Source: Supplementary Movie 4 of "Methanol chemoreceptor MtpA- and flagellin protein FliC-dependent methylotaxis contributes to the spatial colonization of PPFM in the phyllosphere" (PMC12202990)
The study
The authors follow Methylobacterium sp. strain OR01, a pink-pigmented bacterium, on red perilla from inoculated seed through plant growth, and test with gene-deletion mutants whether flagellin and a candidate methanol chemoreceptor matter for where it lives on the plant.

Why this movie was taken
It is the wild-type recording of a motility analysis; a companion movie shows a mutant lacking all three flagellin genes (fliC1, fliC2, fliC3). Wild-type cells were grown in minimal medium with 0.5% methanol and transferred to glass slides; no plant is present. Single panel, greyscale transmitted-light-type image with no fluorescent reporter visible; cells out of the focal plane look blurred. Small coloured dots on some cells probably mark cells chosen for tracking (seven were monitored), but the available text does not explain the colours. Filmed for about 10 s; the frame interval is not stated and no clock is printed. Scale bar 20 µm.

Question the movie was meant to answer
What, if any, movement do individual wild-type cells show in liquid on a slide, and how does it vary between cells?

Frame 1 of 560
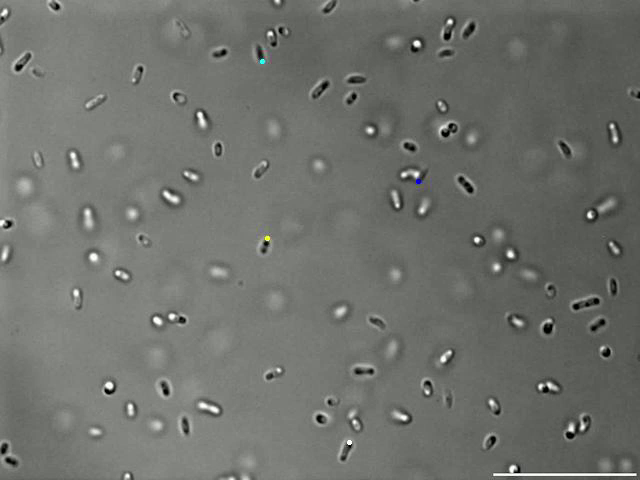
These are free-floating *Methylobacterium* OR01 cells, rods about 2–4 µm long by the scale bar, taken from their leaf habitat and suspended in liquid. In methylotrophs like this, periplasmic dehydrogenases oxidise methanol and pass electrons to the respiratory chain, whose proton gradient normally also powers the flagellar motor. The motor turns a helical filament built of flagellin, which OR01 encodes in three genes (fliC1–3). The filament is too thin to be seen here, so swimming must be inferred from how cell bodies move. At this scale viscosity dominates and a cell stops almost at once when its motor stops. The test is therefore whether cells make directed runs or only jiggle and turn by Brownian motion, which should carry a rod this size just a few micrometres in 10 s.

The population is dispersed, mostly as single cells. Rods lie at all angles, some round because they are seen end-on, and blurred cells show that the suspension extends above or below focus. Several longer cells have a waist or paired lobes, probably dividing after growth on methanol; refractile storage granules might also contribute to the internal spots. Four cells carry dots, probably for tracking. One still frame cannot show which cells are swimming.

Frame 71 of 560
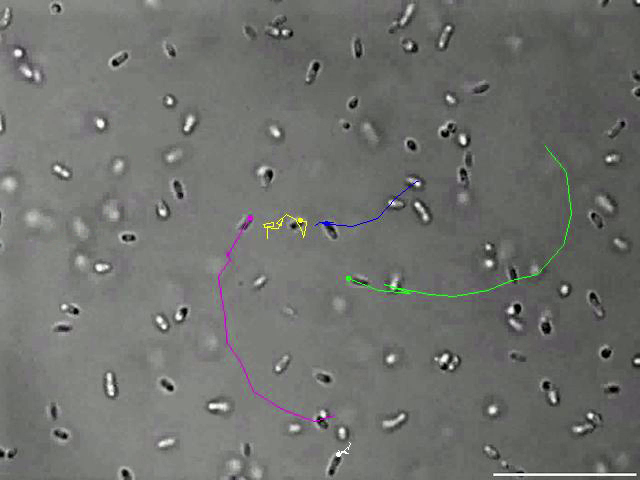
Some wild-type cells are swimming, probably driven by flagellar motors, while most of their neighbours only jiggle and turn. The dots now prove to be tracking marks, and seven cells have been followed. Five make directed runs of about 14 to 50 µm. They travel in different directions past nearly stationary neighbours, so flow cannot be carrying them. If the 560 frames span 10 s, about 1.3 s has passed, and the fastest swim at tens of µm/s.

All five paths bend clockwise in this view. In other bacteria, a body and filament counter-rotating near a surface curve this way, so these cells may be swimming near the glass.

Swimming is intermittent: one cell runs about 16 µm, then stalls with one pole held near one spot while its free end swings, which hints at brief sticking to the glass by that pole. Another pauses and resumes; a third backs up a few µm and goes forward again, probably by motor reversal. Two runners leave the tracked set because they swim out at the edge of the field. Of the remaining two, one zigzags about 6 µm from its start, more than Brownian motion readily explains, so its motor may be weakly active; the other makes little net travel.

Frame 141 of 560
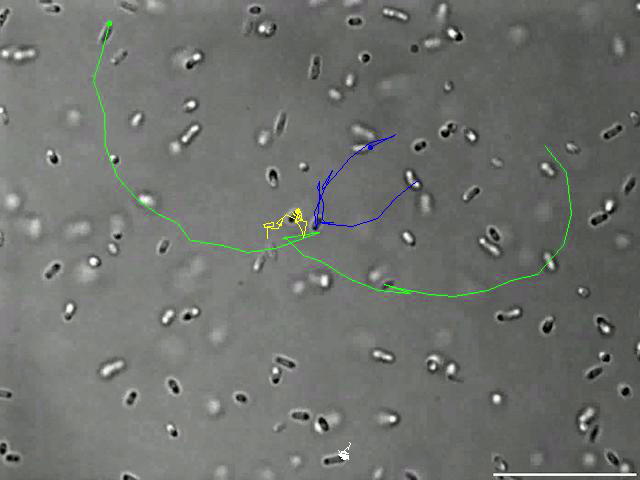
Swimming wild-type cells are switching between forward and backward movement, probably because their flagellar motors reverse rotation. In many bacteria, phosphorylated CheY triggers such switching; that signal is invisible here. The fastest swimmer doubles back about 5 µm, its body turning as it does so, then runs on a different heading for about 54 µm. If the movie spans 10 s, that is roughly 60 µm/s. Which pole leads before and after cannot be told. The cell that had stalled is active again: it shuttles several times over about 6 µm, turning faint for part of this, runs about 16 µm, then backs up.

A third swimmer advances, then retreats about 13 µm with its former leading pole trailing, so it reversed without turning its body around. The forward runs still bend clockwise, but this retreat bends counterclockwise. Reversed rotation near glass would give that opposite curve, as seen when *Helicobacter pylori* reverses [PMC7834020], which supports the surface idea, though one short arc is weak evidence. The cell then stops beside other cells, and its track ends. The two zigzagging cells stay within a few µm, as expected for mostly Brownian motion.

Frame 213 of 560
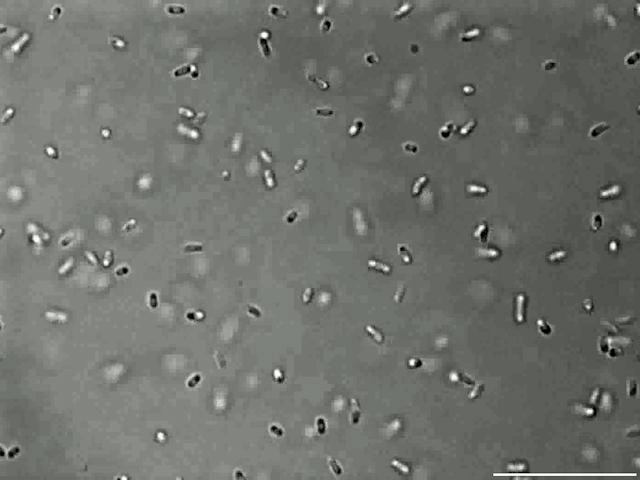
Wild-type cells without marks are swimming too, so the tracked cells were only a sample of the swimmers. One rod runs about 18 µm between frames 147 and 169 along a clockwise bend. A second covers about 23 µm from frame 178 to 205, also bending clockwise, while a third runs about 22 µm another way from frame 182 to 212, bending slightly counterclockwise. If the movie spans 10 s, these are roughly 40 to 50 µm/s. Their opposite bends show that clockwise curving is common but not universal, as expected if some swim backward or away from the glass.

The fastest tracked cell swims out at the edge of the field. The once-stalled cell extends its retreat by about 6 µm in an almost straight line while brightening and fading, so it is probably leaving focus; its track then ends on a small round cell that was already there. All tracks are gone by frame 165.

Flow is unlikely, because a lobed pair on the swimmers' route holds its place throughout. Near that pair, two rods blur while barely shifting sideways, so they are probably drifting in depth by Brownian motion or settling.

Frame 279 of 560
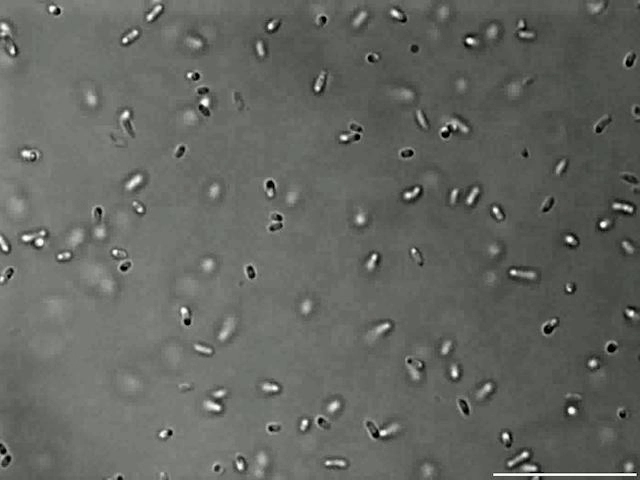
Motile and non-motile behaviour still coexist, with no sign that the population is gathering or that the medium is flowing. If the movie spans 10 s, this interval lasts about 1.2 s. One thin rod swims about 16 µm between frames 215 and 234. It brushes past a nearly stationary cell at frame 223 without stopping and bends clockwise from one step to the next, at roughly 45 µm/s. Two other rods make runs of about 16 to 17 µm at similar speed from frame 216 to 239, on different headings. Runs this straight and fast need thrust, which Brownian motion cannot supply.

Meanwhile a small clump of three or four cells turns over and changes outline yet stays within about 1 µm. Two single rods near it also jiggle in place, as expected of Brownian motion without effective thrust. Another nearby cell sharpens from a blur into a rod while shifting only 1–2 µm sideways, so it is changing depth or tilt.

The cells share one genotype and medium, so the contrast may reflect differences in flagellar assembly, filaments sheared during transfer, or paused motors. This movie cannot separate these.

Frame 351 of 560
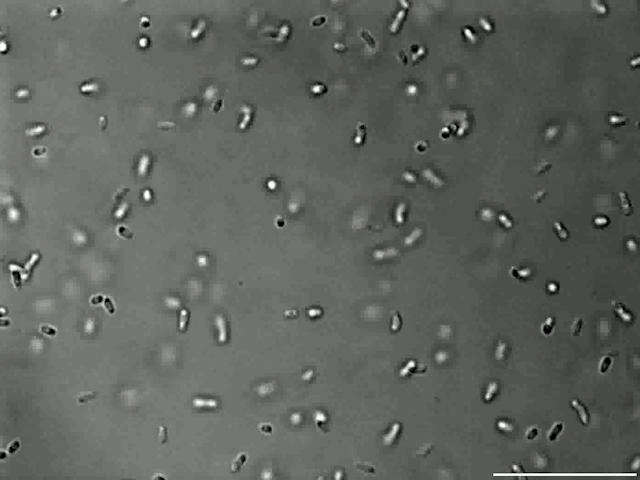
Wild-type cells are still making long runs while others join a clump. One unmarked rod crosses about 26 µm between frames 320 and 350 in a nearly straight path, roughly 50 µm/s if the movie spans 10 s, and pales on the way as it changes depth. Another runs about 20 µm from frame 297 to 331 while slowing to a little over half its speed, and ends beside a bright cell; fading motor thrust or drag near a surface could explain this.

At one edge of the field, the small clump seen earlier shifts about 4 µm and rearranges between frames 280 and 303 as a lobed rod moves in and a second rod joins. By frame 319 it is a branched clump of at least four cells, which then stays within about 1.5 µm. A further rod touches it from frame 307 but is gone by 330, so touching does not always hold. In related alphaproteobacteria, sticky polysaccharide at one pole joins cells end to end, but daughters still attached after division, or cells overlapping in depth, could look similar. Not far away, two dark rods meet at frame 319 and remain as a V to the current frame. These groupings are local; the population is not gathering.

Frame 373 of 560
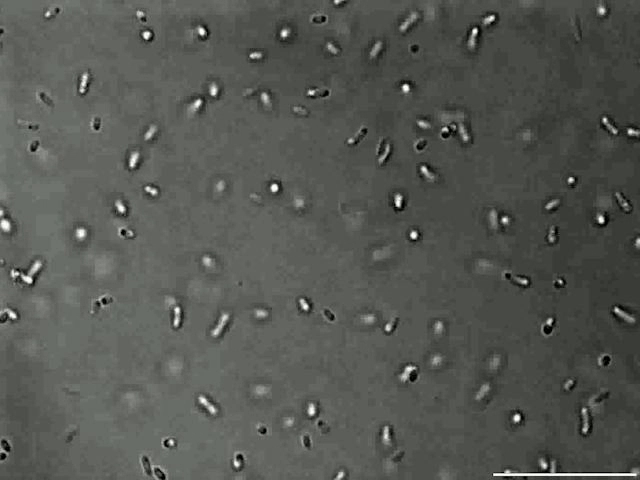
Unmarked wild-type cells are still swimming, some in short runs among cells that stay put. Beside the stationary lobed cells, one rod advances steadily by about 11 µm, passing over or under a neighbour that hardly moves, then appears to back up about 2 µm. If the movie spans 10 s, that is roughly 40 µm/s, too fast and too steady for diffusion. The rod brightens as it goes, so it is probably also changing depth.

A second rod runs about 7 µm toward another cell, nearly stops beside it, and by the current frame two rods lie apart there. If these are the same two, their contact was brief and their surfaces did not bind, although overlap at different depths could look alike. The branched clump, by contrast, changes outline but stays within about 1 µm, which fits lasting attachment. Motor pausing, or obstruction by the neighbour, could explain the second rod's stop.

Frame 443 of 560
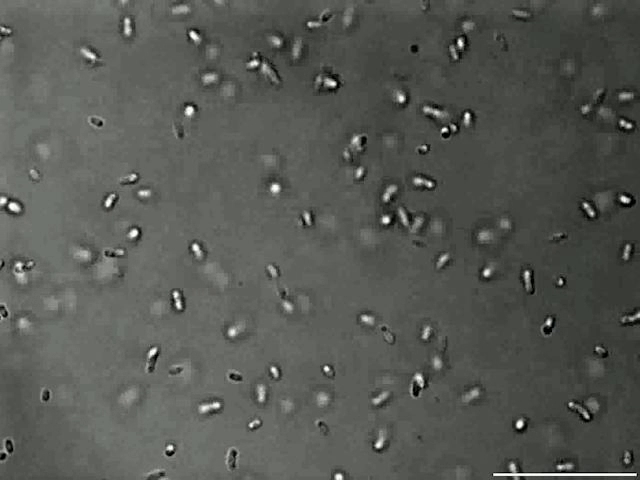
Wild-type cells touch and part again, so contact need not mean attachment. In the quarter of the field around the branched clump, a thin rod arrives beside a nearly stationary cell, forming a V by frame 411, and lies about 5 µm away by 418. Two dark rods stay end to end for longer, swivelling about their joint until frame 395. They part by 399, and neither is left at that spot by 415. A joint that swivels yet lets go fits weak, perhaps polar, sticking, though overlap in depth could mimic some of these contacts.

The branched clump loses its sharp second arm and by the current frame is a lobed rod over a blurred body. It may have tilted out of focus or lost a cell, so the case for lasting attachment is weaker.

Swimming continues alongside. One unmarked rod crosses about 21 µm in a straight line between frames 408 and 431, roughly 50 µm/s if the movie spans 10 s, and passes from dark to bright to blurred, so it is also changing depth. Cells near the clump drift only 1–2 µm, which again argues against flow.

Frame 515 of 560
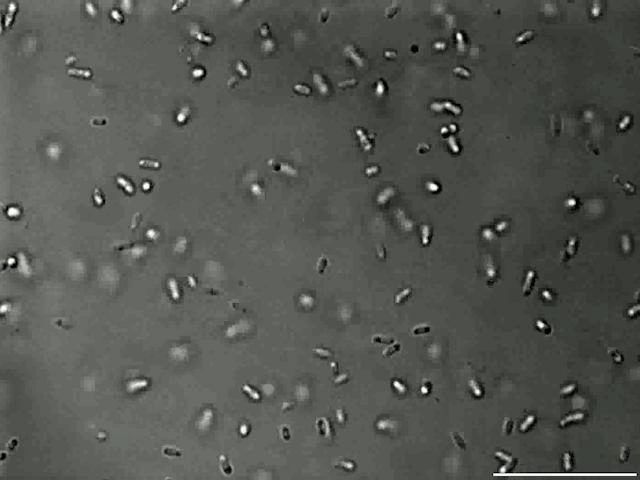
Wild-type cells divide between clear swimmers and cells that stay put. One rod crosses about 20 µm between frames 469 and 492 at nearly constant speed, roughly 48 µm/s if the movie spans 10 s. Another covers about 17 µm from frame 469 to 496, slower at about 32 µm/s, and darkens as it goes, so it is changing depth or tilt.

A third swimmer comes in beside a lobed cell by frame 457, shifts around near it until about 480, then moves off and is gone by 487, while the lobed cell moves little. Motor pausing, or weak contact that thrust can break, could explain this stop. By contrast, a rod beside the bright pair stays within 3 µm and ends up on another side, perhaps loosely tethered or just diffusing nearby.

The cells that stay put seem to do so in two ways. A small rod and a round cell beside the bright pair each hold position to within less than 1 µm. Free Brownian motion should carry them at least 1 µm in the interval's 1.3 s, so the glass probably holds them. Elsewhere, a rod drifts about 2.5 µm and ends nearly end-on, as an unattached, non-swimming cell would.

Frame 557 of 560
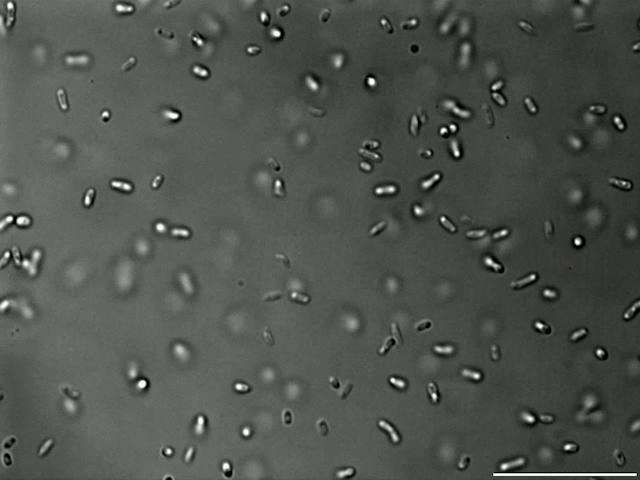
One wild-type cell makes another swimming run here, stopping and restarting along the way. A thin rod near mid-field advances about 11 µm past a lobed cell between frames 533 and 549, pauses or slips back about 1 µm beside the round cell noted earlier, then probably gains about 4 µm more. If the movie spans 10 s, it swims at roughly 40 µm/s and all but stops for about 0.1 s. A motor pause or reversal, or drag from the neighbour, could explain this. Its path is nearly straight. A second thin rod appears beside it at the end of the pause, so the identity of the last step is less certain.

The cells it passes are moved mainly by thermal motion. The lobed cell was nearly end-on at first and has tipped flat, staying within 1 µm. One blurred neighbour sharpens while another cell blurs, so cells are changing depth or tilt independently.

The edge clump comes back into focus near its earlier place as a lobed rod with a round cell, and thin rods gather beside it, so some of its cells probably stayed together while out of focus. To the end, then, genetically alike cells show both swimming and passive motion.

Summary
*Methylobacterium* OR01 cells probably swim with flagellar motors powered by the proton gradient that respiration, fed here by methanol oxidation, normally sustains. Neither filaments nor energetics are visible, so body movement is the evidence. Times assume 560 frames span 10 s.

By about 1.3 s, five of seven tracked cells had made directed runs past nearly stationary neighbours, while two zigzagged with little net travel. By 2.5 s, swimmers had stalled, restarted and backed up, and the fastest ran for about 54 µm at roughly 60 µm/s. Most tracked runs curved clockwise, suggesting swimming near glass. Tracking stopped by about 2.9 s, some cells having swum out of view.

Unmarked cells kept making straight runs of about 10 to 30 µm, commonly at 30 to 50 µm/s, in every later interval. Others drifted, turned or changed depth, and a few held almost still, probably stuck to glass. A small clump at one edge gained and perhaps lost cells; many contacts were brief. The population neither gathered nor flowed in one direction.

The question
Individual wild-type cells do swim, and they differ widely. Some make fast, directed runs with stalls and reversals, some show only Brownian-like motion, and some barely move. Frames 71 and 141 show this best because tracks preserve identity; unmarked runs at frames 178–212, 215–234 and 320–350 show that swimming was not limited to the chosen cells.

The movie answers clearly that wild-type cells swim, but only partly how they vary. Cells cross the focal plane, so the swimming fraction cannot be counted. Speeds depend on the assumed duration: passive cells jiggle about twice as much as rods this size should at that rate, so true speeds may be up to half as large. In the companion movie of cells lacking all three flagellins, the five tracked cells stay within about 4 µm and no comparable run could be traced. Together the two movies support a need for flagellin in swimming.

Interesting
First, swimmers back up, at least one without turning its body, and the fastest resumed on a new heading after doubling back (by frame 141). This could be a run-reverse-flick pattern, as in *Vibrio alginolyticus* with its single polar flagellum [PMC4640873]. Reversal is fairly certain; a flick is a guess. Fluorescent filament labelling with high-speed imaging, and *cheY* deletion, would test it.

Second, tracked forward runs curve clockwise, while one retreat curved the opposite way. In *Helicobacter pylori*, reversing near glass flips the curve in this way [PMC7834020]. Confidence is moderate: among unmarked runs clockwise bends outnumber counterclockwise ones roughly two to one, but many are nearly straight. Three-dimensional tracking at known distances from glass would test whether curvature fades with height.

Third, a pair of round cells stays in place to within about 0.7 µm from frame 1 to frame 557, while neighbours drift or swim, and one swimmer stalled with one pole held while its body swung (frames 24–77). Surface attachment, perhaps by a pole, is likely, and its basis is unknown; it might relate to holding on to leaves. Gentle flow would test attachment, and polysaccharide staining with adhesin and flagellin mutants would test what holds the cells.

